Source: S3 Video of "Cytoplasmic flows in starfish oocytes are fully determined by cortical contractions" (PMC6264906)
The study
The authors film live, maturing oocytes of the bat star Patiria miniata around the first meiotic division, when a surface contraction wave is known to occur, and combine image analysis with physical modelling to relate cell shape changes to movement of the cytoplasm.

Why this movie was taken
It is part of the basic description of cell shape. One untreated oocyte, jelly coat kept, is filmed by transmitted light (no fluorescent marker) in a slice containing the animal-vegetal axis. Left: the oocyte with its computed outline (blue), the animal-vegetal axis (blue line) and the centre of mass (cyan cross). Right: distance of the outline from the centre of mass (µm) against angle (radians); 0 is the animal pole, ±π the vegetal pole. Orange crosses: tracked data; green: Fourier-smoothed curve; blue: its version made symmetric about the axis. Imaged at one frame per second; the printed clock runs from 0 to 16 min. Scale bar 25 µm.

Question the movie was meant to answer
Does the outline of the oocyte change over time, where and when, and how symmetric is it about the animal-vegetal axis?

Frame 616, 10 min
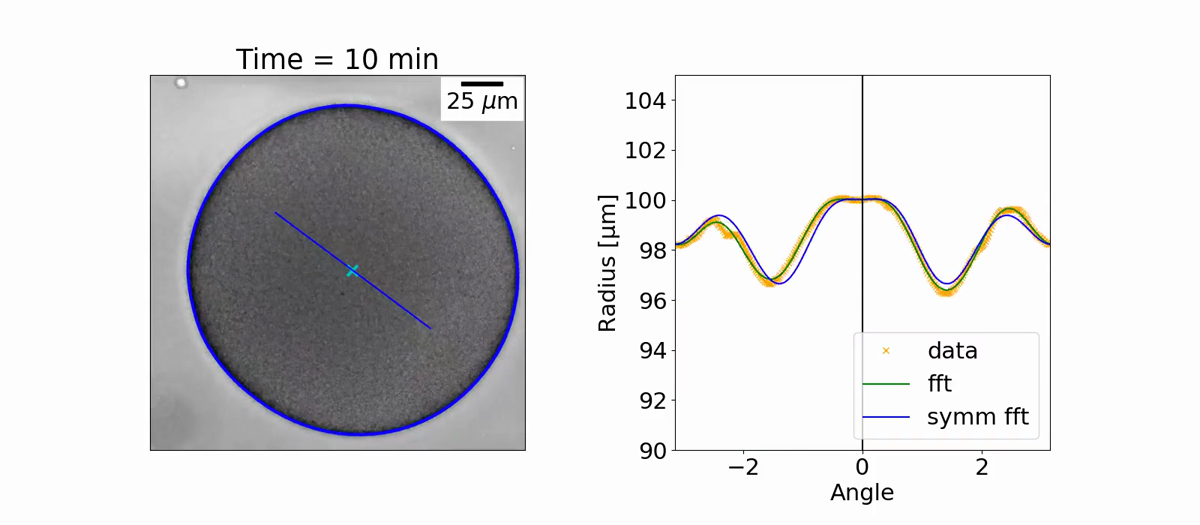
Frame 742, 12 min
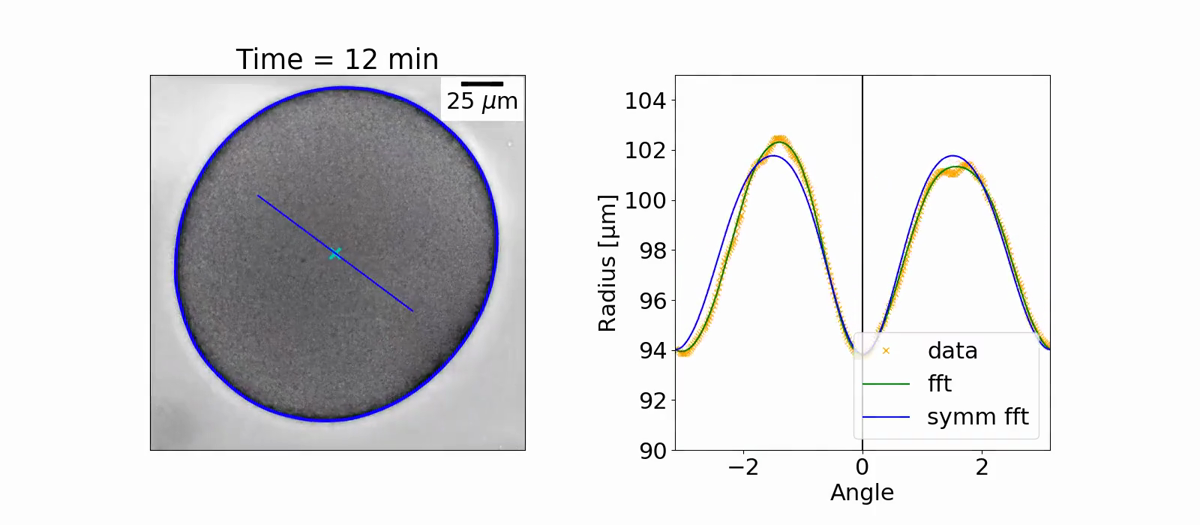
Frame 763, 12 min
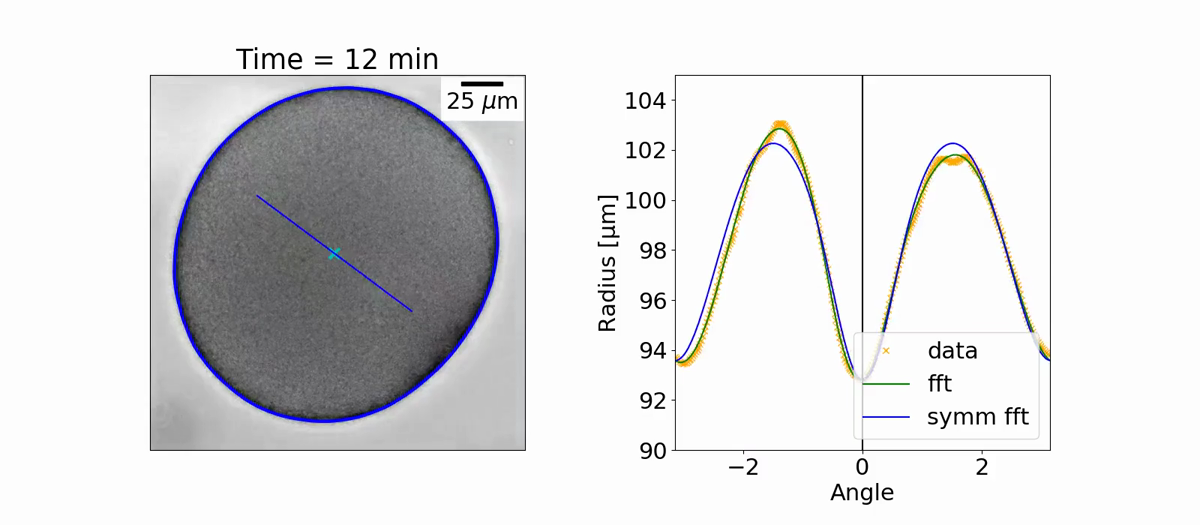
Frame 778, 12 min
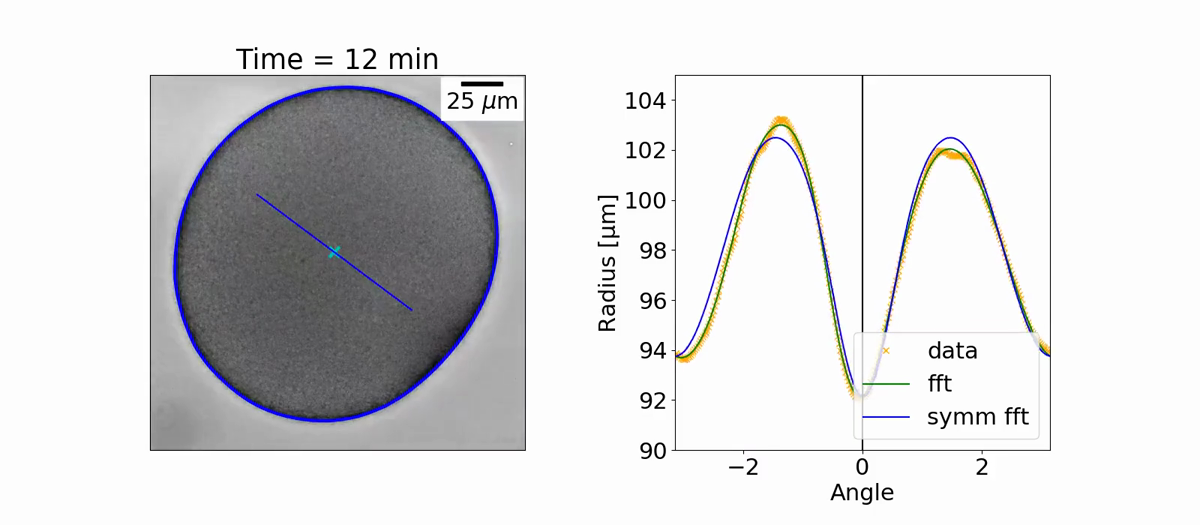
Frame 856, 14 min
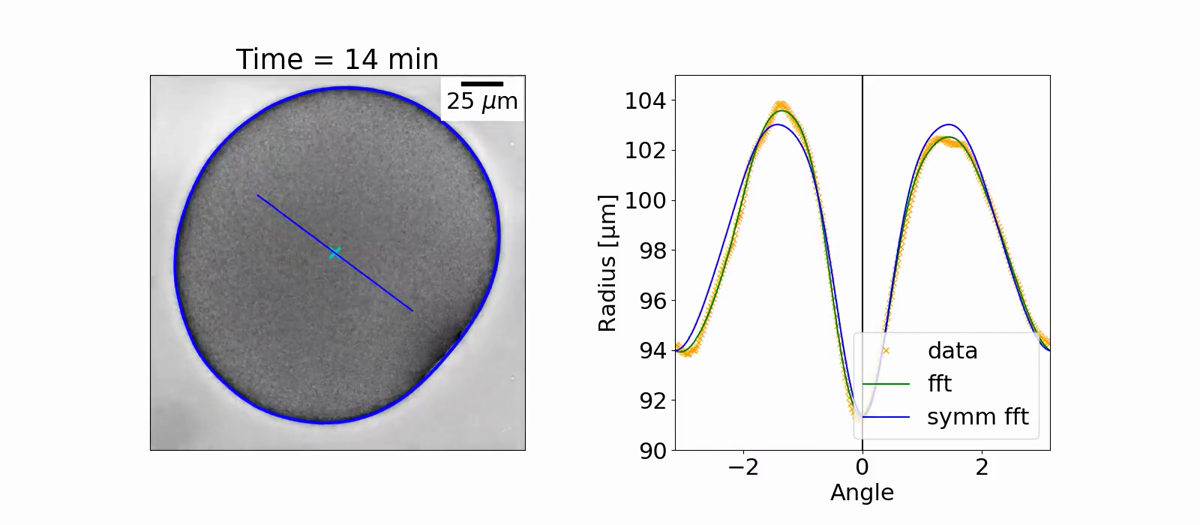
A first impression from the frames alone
Apparent volume is not conserved: the outline is drawn in almost everywhere near 9.5 min and is later larger than at rest. Seen: at frame 571 nearly the whole outline reads at or below its resting value (poles about 97.5 µm against 98–99 µm, equator about 98.6 µm against about 100 µm), with no compensating bulge in the slice. Rotating the curves about the axis by rough by-eye integration gives a few percent less volume than at rest around frames 571–600, and a few percent more by about frame 800. Unlike the tracking jumps, this builds over tens of seconds and is larger. Established: cytoplasm is nearly incompressible. Inference: material probably bulges outside the slice, so the oocyte is not round about its axis while the belt crosses the equator, or the focal section of the cell changes. The notes checked volume only in the flattened phases.

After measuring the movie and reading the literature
Oocyte slice seems to lose then gain volume
When a ring of contraction crosses the middle of a starfish egg cell, the volume worked out from a single flat slice drops by about 4-5% and then returns to, or slightly above, its starting value, an effect the authors themselves plot and put down to cells being squashed in the imaging chamber.

A contraction wave sweeps the bat star oocyte from vegetal to animal pole. The first reader noticed that the outline seems to shrink almost everywhere near 9.5 min, implying lost volume, and later to be larger than at rest. The decisive test, imaging this cell's height, does not exist in these files.

One part fails: the outline is not later larger. Slice area stays about 2% below rest to the end; only rotating the flattened outline gives extra volume, by 1-2%, close to the tracker's jumps.

The dip is real in this one cell. Rotated volume varies by 0.48% before the wave, falls to -4.6% at frames 621-640 and is back near frame 750. Near frame 571, 89% of the outline lies inside its resting position; by the volume minimum, a minute later, only 58% does. The brightness profile across the outline keeps its place, focus does not follow the dip, and neither does drift in the plane.

The dip repeats in 2 of 2 other slices with a strong wave, S6 at -10.5% and S11 at -5.5%; the overshoot repeats in 0 of 2. A blebbistatin-treated cell stays within about 1.2%, but it hardly changes shape, so it does not separate artefact from real volume change.

The best explanation is flattening in the chamber, so that width lost in the slice is not matched in height. The free 3D cell changes true volume by only about 0.5% (Fig 1D), and its silhouette grows when elongated, whereas the chamber cell's area falls. Against a clean story, rotating that free silhouette gives +2 to +3% and then -3 to -5%, partly perspective, so a single view can mislead without any chamber. A focal shift of about 17 um is not excluded.

The paper already says this. The Discussion gives 3% and 4% reductions for this cell, 8% and 12% over 24, and calls their size and the overshoot probable artefacts of confinement. S5 Fig plots them, with a loss in 24 of 24 cells, and its caption names flattening. S1 Fig identifies the main-text cell as the one in this movie. The reader's inference agrees with the authors', but the bulge outside the slice has been seen by neither. Nothing new in biology remains.

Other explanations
1. Imaged section leaves the mid-plane. Would need about a 17 um z shift for about 3% area (inference, 98 um sphere). In-plane drift reaches 10.6 um, so a z shift is not excluded, but drift peaks at frame 580, before the minimum, and does not follow volume (r = -0.11). Slices were chosen at maximal area, so it does not easily give an overshoot. About 10% as main cause.
2. Real water loss and regain. One unconfined 3D cell shows about 0.5%; this cell could differ. About 5%.
3. Tracker bias. Steps of 0.3-0.8% in area exist, but the edge profile keeps its place, and my own segmentation finds the dip in raw S6 and in the cortex ring of S11. About 3% for the dip; it may account for part of the overshoot.
4. Wrong axis in the slice. Turning it 15 degrees changes S6 only from -10.5 to about -9.6% and leaves S11 at -4.5 to -5.3% at frame 1801. About 2%.
5. Wave not axisymmetric even without a chamber. Fig 1B looks symmetric; I could not measure S2 because its rendered shadow broke the outline. About 5%.

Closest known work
PMC6264906 (source, opened): same dip, overshoot and explanation. Left over as mine: slice area stays below rest while rotated volume recovers, and the S6, S9 and S11 measurements. These are checks, not new biology.
PMC5636809 (Bischof et al. 2017, opened at keyword passages): same wave, larger deformation without jelly, simulation with a volume-stiffness term; no slice-volume curve in the passages read.
PMC3832532 (abstract only): surface tension in starfish oocyte meiosis, not volume.

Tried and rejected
Checks returned nothing. The gradient contour of a check failed on late S1 frames by catching the drawn box (-12 to -14%); replaced by the thresholded silhouette of a check (two thresholds agree on direction). S2 silhouette in a check cut off the shaded side; its numbers are not used. The a check S11 outlier (frame 481) was outside the baseline used and is unexplained; the finer run starts at frame 905. Plotted radius at exactly angle 0 is corrupted by the black line and legend but has no weight in the volume. S5 Fig was found only under .tiff. S4, S5, S7, S8, S10 and S12 not opened (limit of 5). In S11 the extruded polar body may add small errors, and I did not establish whether S6, S9 and S11 were chamber-mounted beyond the general 2D Methods.

